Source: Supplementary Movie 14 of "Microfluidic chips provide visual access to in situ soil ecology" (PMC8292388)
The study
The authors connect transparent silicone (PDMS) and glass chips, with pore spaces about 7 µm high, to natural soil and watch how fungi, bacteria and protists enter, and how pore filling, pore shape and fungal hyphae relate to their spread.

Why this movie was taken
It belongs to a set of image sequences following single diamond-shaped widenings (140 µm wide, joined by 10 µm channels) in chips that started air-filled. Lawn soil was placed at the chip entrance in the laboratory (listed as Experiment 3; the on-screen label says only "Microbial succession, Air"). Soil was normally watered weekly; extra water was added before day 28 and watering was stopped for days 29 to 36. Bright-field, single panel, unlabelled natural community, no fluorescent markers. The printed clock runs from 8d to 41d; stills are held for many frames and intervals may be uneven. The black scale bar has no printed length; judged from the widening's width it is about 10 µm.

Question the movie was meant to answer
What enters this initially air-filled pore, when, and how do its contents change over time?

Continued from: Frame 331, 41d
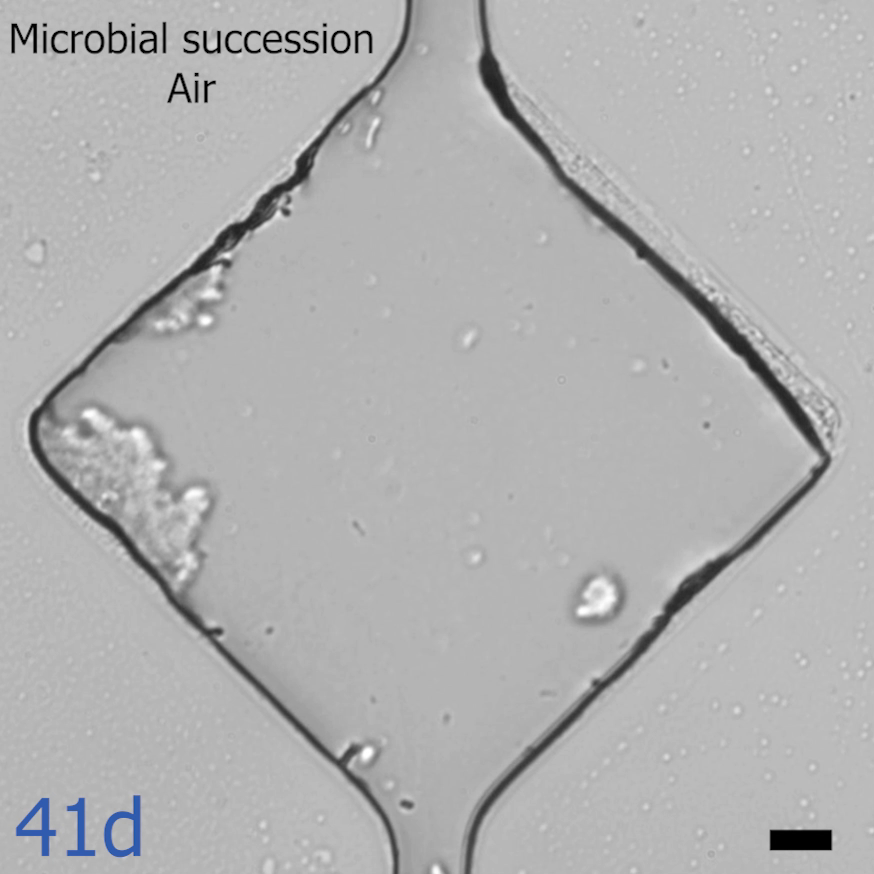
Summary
Water controls access to this soil pore. Air bars swimmers, while connected liquid lets bacteria and nematodes in. At day 8 the pore was probably air-filled and lined with dew. By day 10 the droplets had given way to larger islands, and by day 12 to nearly continuous water. Air re-entered through both channels by day 14 and pushed farther in on one side by day 18. It had stopped advancing by day 20, when droplets, probably condensation, increased in the air pocket. By day 25 the pore had flooded again, possibly helped by extra watering.

A nematode and a probable bacterial colony were present by day 28, and a faint smudge on the same wall at day 25 may be the colony's first trace. At least two nematodes occupied the pore on day 32, apparently both tail inward, and bacterial patches had spread by day 36. By day 41 most water had drained, probably a delayed effect of the watering stop. The nematodes were gone, but compacted bacterial patches and a granular wedge of water remained. The filling, draining, arrivals and departures themselves fell between stills.

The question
The movie answers it partly. It shows the order of contents fairly clearly: dew (day 8), larger water islands (day 10), near-complete flooding (day 12), partial air return (days 14–20), reflooding (day 25), nematodes with probable bacteria (days 28–36), then air with bacterial remains (day 41). No hypha or protist is recognisable in any still, so hyphae inside this pore were not needed for visible colonisation, though hyphae outside the view could have helped. This course is not general: in a parallel pore imaged on many of the same days, hyphae were present by day 10. Air and water are inferred from menisci, wall contrast and the shading of air-filled channels. The movie cannot give exact arrival times, the identity of the bacteria, or whether watering caused each change, because stills are sparse and only one pore is followed.

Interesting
1. Dew gave way to connected water before visible colonists arrived. Vapour may therefore help build swimming routes through air-filled soil. The order is clear, the role of dew uncertain: in another air-filled pore of this study, droplets grew for about a week but were still separate on day 22, so inflow may have completed the filling here. Test with frequent imaging, controlled humidity and dyed soil water, since condensed water would carry no dye.

2. A nematode, an animal the background does not mention, had its head beside the colony on day 29, and another apparently lay with its tail in it on day 32; bacterial patches also multiplied. Worms may seed bacteria and perhaps graze them. The contact is clear; feeding and transport are guesses, and the mouthpart does not settle the diet. Test with fluorescent bacteria, continuous video of gut contents, and pores with and without worms.

3. Bacterial patches stayed in place after drainage, and granules lay in a wedge of water along a wall that had carried a patch. A sticky matrix and corner water may shelter survivors until rewetting. Their persistence is clear, their survival unknown, and the granules may not all be bacteria. Test with viability and matrix stains, then rewet and watch for regrowth.

